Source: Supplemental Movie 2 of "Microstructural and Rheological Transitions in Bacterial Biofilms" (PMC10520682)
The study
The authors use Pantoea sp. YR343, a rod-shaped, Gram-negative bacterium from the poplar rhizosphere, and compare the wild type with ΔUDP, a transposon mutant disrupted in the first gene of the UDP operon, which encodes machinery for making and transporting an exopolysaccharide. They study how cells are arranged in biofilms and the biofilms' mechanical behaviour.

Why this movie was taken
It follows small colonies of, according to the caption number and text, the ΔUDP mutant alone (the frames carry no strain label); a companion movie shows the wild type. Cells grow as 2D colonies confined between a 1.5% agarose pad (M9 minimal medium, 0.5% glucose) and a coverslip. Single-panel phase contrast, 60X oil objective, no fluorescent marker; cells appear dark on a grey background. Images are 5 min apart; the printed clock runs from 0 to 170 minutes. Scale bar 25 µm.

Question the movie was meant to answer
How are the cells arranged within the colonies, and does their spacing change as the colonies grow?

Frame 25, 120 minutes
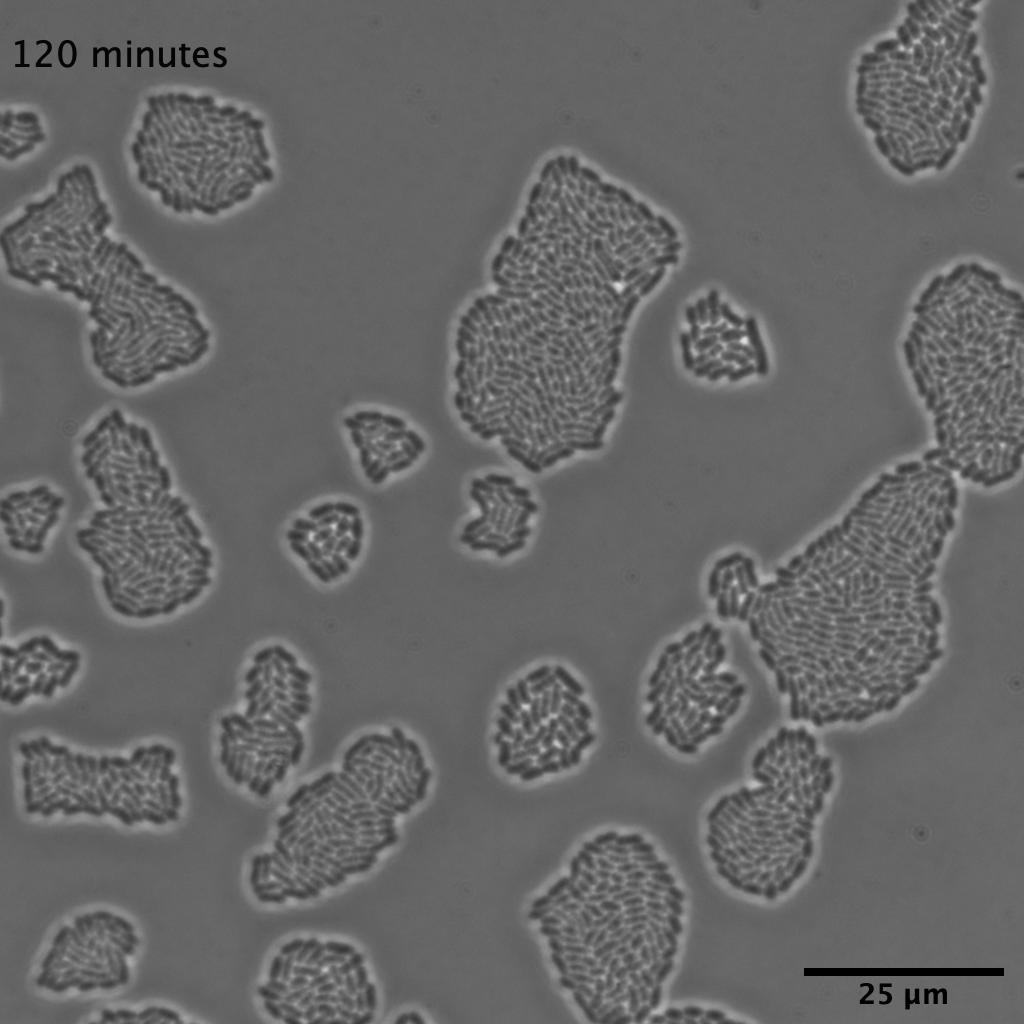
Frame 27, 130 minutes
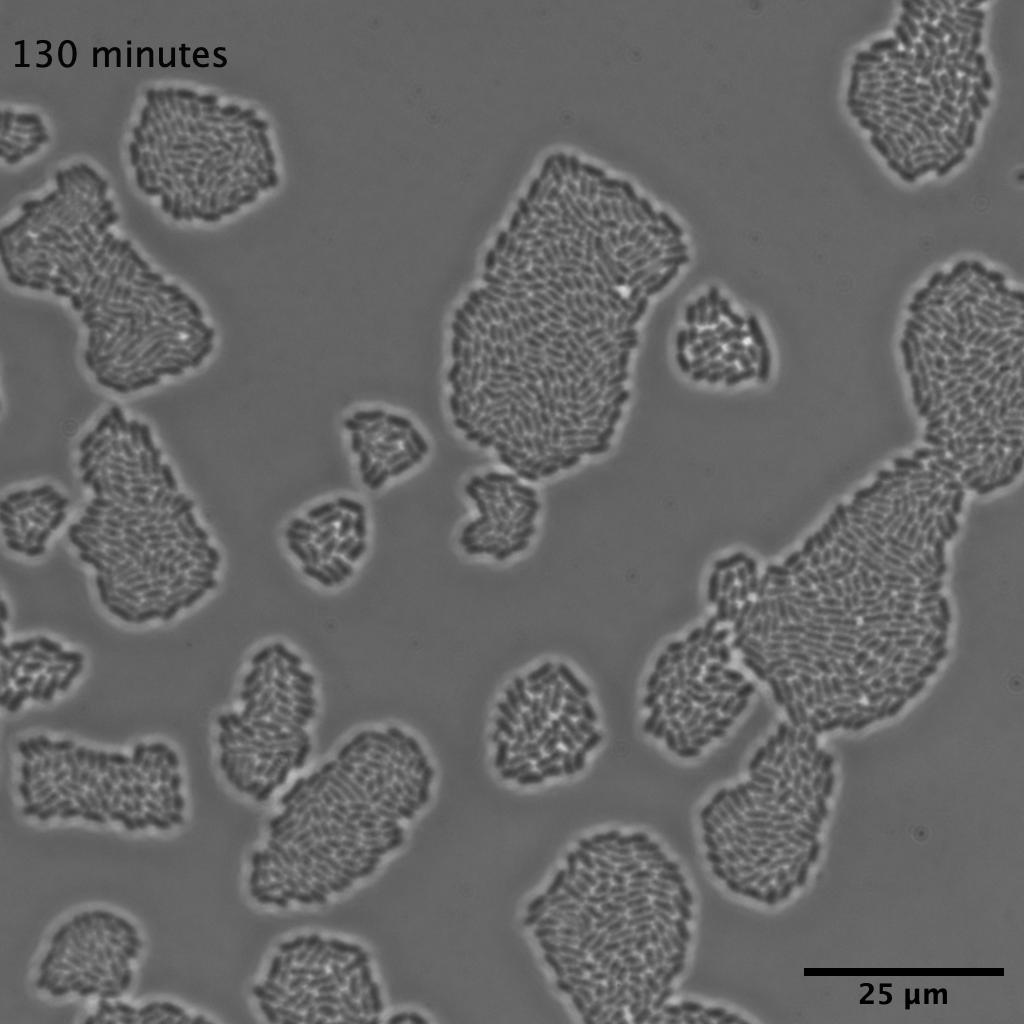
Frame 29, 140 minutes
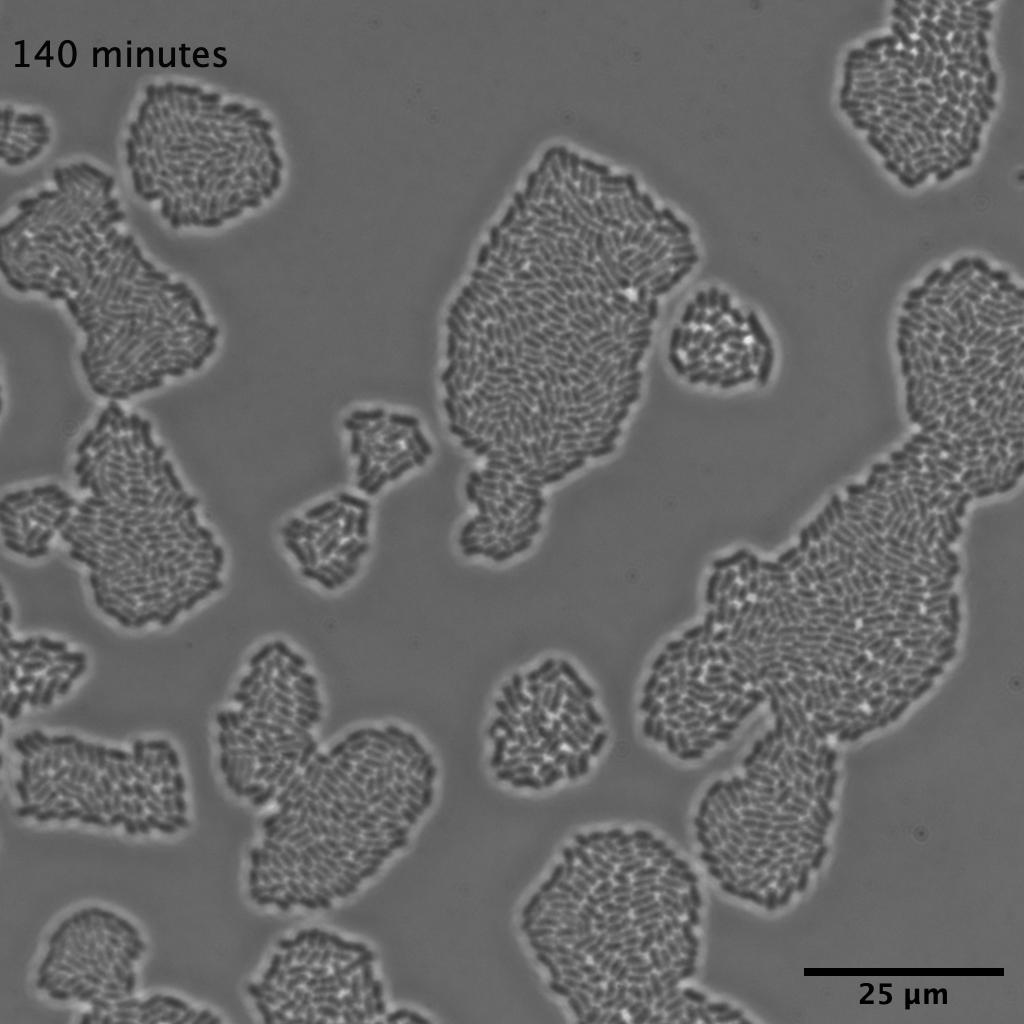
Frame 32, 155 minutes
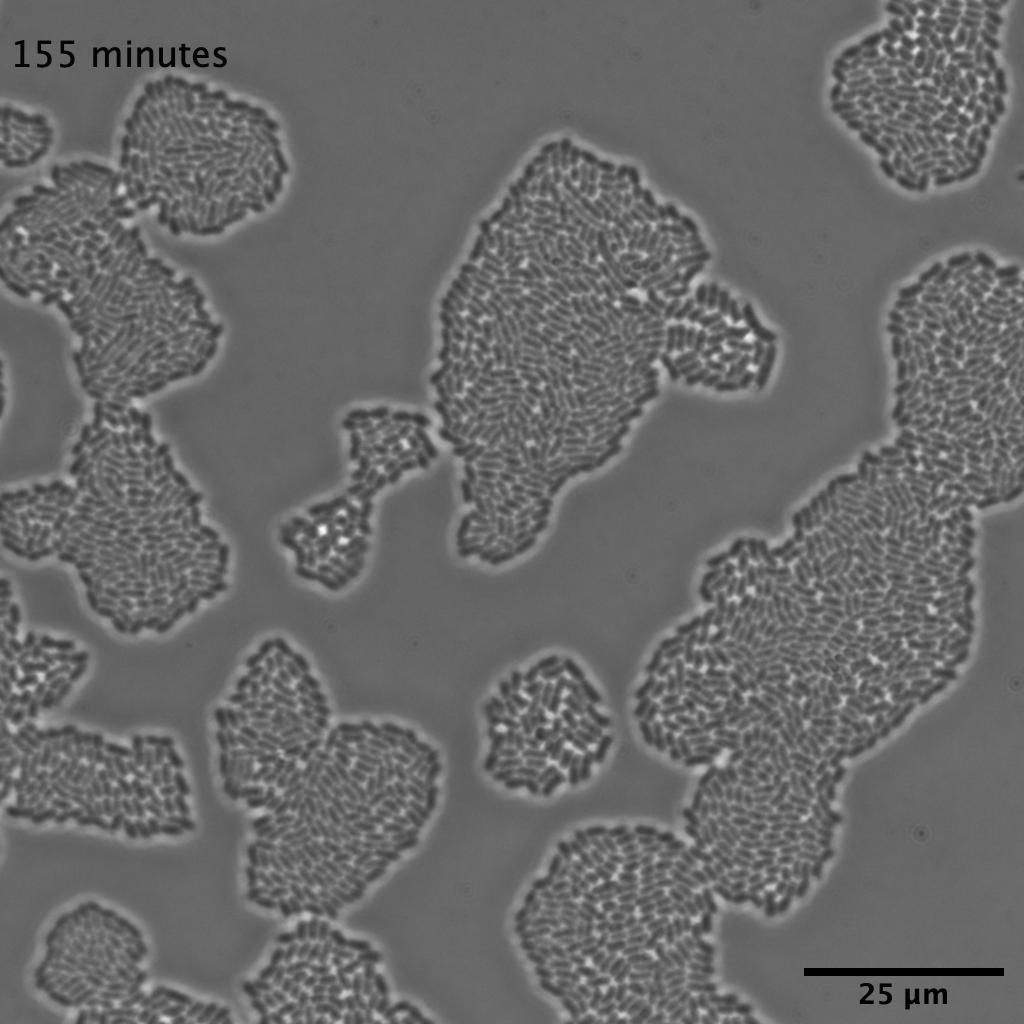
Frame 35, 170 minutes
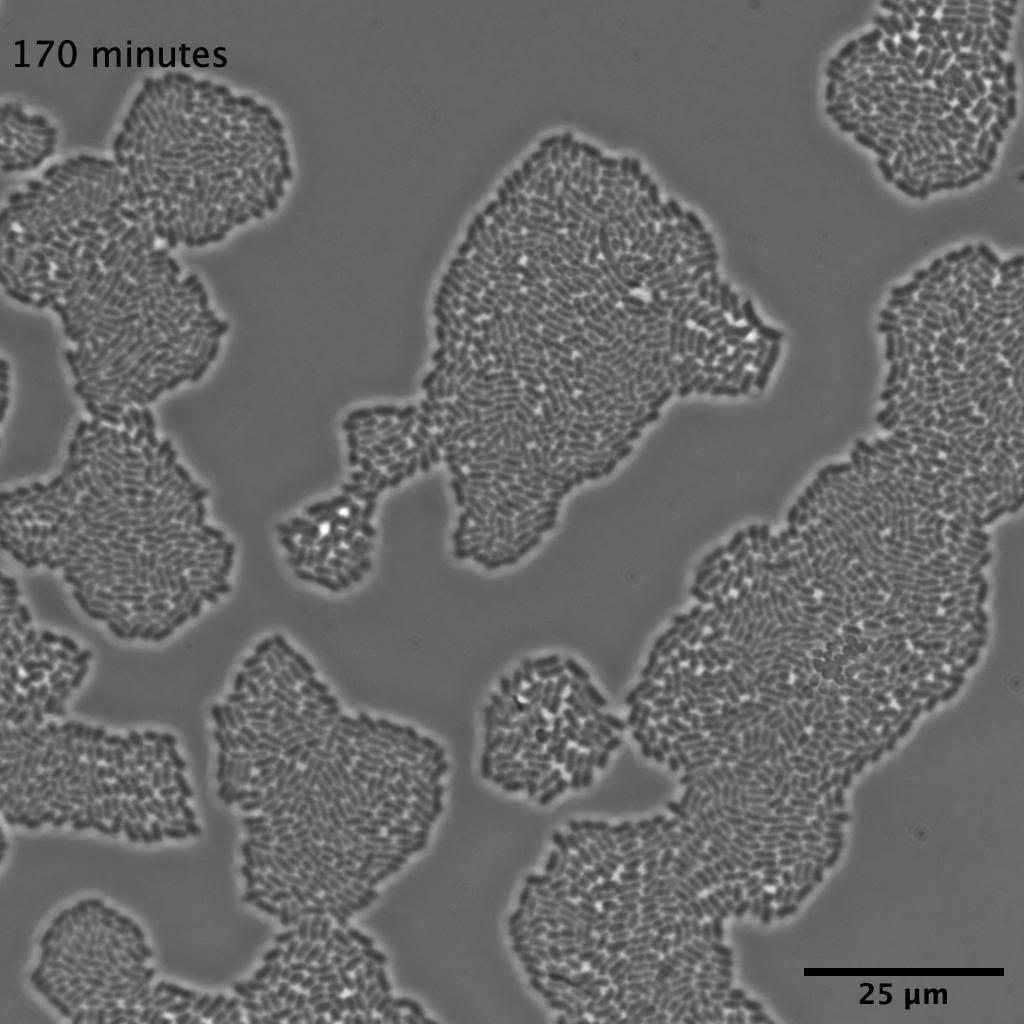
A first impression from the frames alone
Colonies of similar size and age differ in packing, as if each clone has its own tightness. Seen: bright gaps become coarse in several small colonies, yet the small lower-left fan and the upper-left round colony stay finely packed to the end. A coarse colony lies close to the fine fan, so neither colony size nor a smooth focus tilt explains the pattern well. Inference: founders may differ in residual matrix, surface adhesin state, cell shape or growth state and pass this on for several generations. This would be hidden heterogeneity inside a supposedly uniform mutant. Uneven local agarose contact is the main alternative.

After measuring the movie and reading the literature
Some mutant colonies show coarser gaps than others
In one field of an exopolysaccharide-poor bacterial mutant, three small colonies have gaps between cells that are brighter and larger than in like-sized neighbours at the same time, but the movie does not show that they are truly less densely packed, nor whether the difference is inherited or local.

Two tests that the claim needs are missing or unfavourable. Cell counting failed, so packing density was not measured. The nearest substitute, bright-area fraction, does not separate the groups: at 100 minutes the supposedly tight fan scores highest of 20 objects. Inheritance could not be tested at all.

What is seen is narrower but clear. All three colonies named as loose have the coarsest, brightest gaps, ranking first to third of 16 at 100 minutes (21.8, 21.2, 18.3). The two named tight colonies rank 14th and 16th (12.0, 11.0), and two tight colonies of similar small size give 11.6 and 12.0. A second brightness measure puts the same three first of 20 and first of 13. The ranking survives changes in edge margin and removal of the brightest pixels, and the difference is mainly in gap size and brightness rather than number, though intermediate colonies overlap.

Colony area, field position and halo do not explain this at 100 minutes. Some measurements speak the other way: position explained 40% of the variance at 80 minutes, and slower recent growth and crowding each show a weak trend. A focus shift follows between 105 and 125 minutes, so later coarsening is partly optical, and a larger optical share is possible because only brightness-weighted measures separate the colonies.

Persistence is partial. Two touching pairs still differ at the end, 24.7 against 11.9 and 11.7 against 19.1. Yet the left-small colony was not loose at 80 minutes, two other colonies changed rank, and region explains only about a quarter of tile variance. After the right-small colony touches its tight neighbour, the coarse zone recedes near the contact. A fixed tightness for each clone is therefore not shown.

My preferred explanation, somewhat under even odds, is mechanical history: early gaps beside long or misaligned cells fail to close. It rests on one gap followed by eye in one of three loose colonies and on differing early arrangements. Patchy pad contact, optics, residual polysaccharide and inherited state remain open.

The source paper plots mean packing with its spread (Fig 1E) and calls the mutant jammed, without comparing colonies. The nearest opened paper shows that agarose conditions set colony density. Founder memory is known elsewhere but resets at stationary phase. What remains new is a description from one field, with no replicate movie. Segmenting cells, then growing marked founders apart on a flat ceiling, would decide the matter.

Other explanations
1. Patchy pad contact, adhesion or liquid film, about 22%. For: confined-colony density depends on agarose (PMC4208374); crowding hint rho 0.45; f17 position plane R2 0.40. Against: abrupt texture change where colonies touch; no plane at f21. Patchy contact was not tested.
2. Founder-inherited surface, matrix or adhesin state, about 10%. For: left-small derives from one doublet; 2 touching pairs still differ at f35. Against: founder and place are fully confounded; many frame-1 objects are already multicellular; left-small was not loose at f17; bottom and upper-right colonies change rank; after contact the coarse zone recedes, RMS at x=656 falling from 23.7 (f32) to 12.9 (f35), although closure of the junction may explain this.
3. Residual exopolysaccharide with differing onset, about 10%. For: the mutant still makes some (Fig 1B, Table S2), mean phi dips late (Fig 1E), upper-right loosens late. Against: the three small colonies differ before that.
4. Optics: focus, tilt or phase shade-off, about 12% as main cause. For: brightness-based measures separate the colonies while bright-area fraction does not; focus shift at f21-26; halo correlation at f25. Against: differences precede the shift and gaps are resolved by eye.
5. Wild-type contamination, about 1%. Against: short rods like their neighbours and no radial array, by eye.

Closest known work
Nearest: PMC4208374 (opened in passages), E. coli under agarose: mean cell density rises with agarose concentration. Same geometry; differs in comparing conditions, not neighbouring colonies on one pad.
PMC10520682 (source, opened): same movie, ensemble phi only.
PMC5856753 (opened in passages): heterogeneous polar adhesion sets microcolony shape; readout is shape and force, not gaps.
PMC12456302 (opened in passages): founder states, including fimbriae and capsule genes, persist over 20 generations but reset at stationary phase, which weighs against inheritance from the overnight culture used here; no packing measure.
PMC6224386 (abstract only): pili forces and heterogeneity within Neisseria microcolonies.
Left as new: only the description that like-sized colonies of one exopolysaccharide mutant differ in gap coarseness in one field.

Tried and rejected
Dark-threshold masks broke large colonies after f25; gap fractions are quoted only for f21 and f25, for intact objects, and they count against a packing claim. Halo-based masks give some false objects in f23-25, so main statistics rest on f17-21. Cells per area from intensity minima missed many cells. Post-merger component values were not used for single colonies. Cross-movie CVs were rejected because of background objects and differing contrast. Missing tests: true cell segmentation, orientation analysis, a second mutant field, z-stacks, lectin staining and regrowth. The tool budget (40 calls) was spent, so the first two could not be added; the others need new experiments or data.

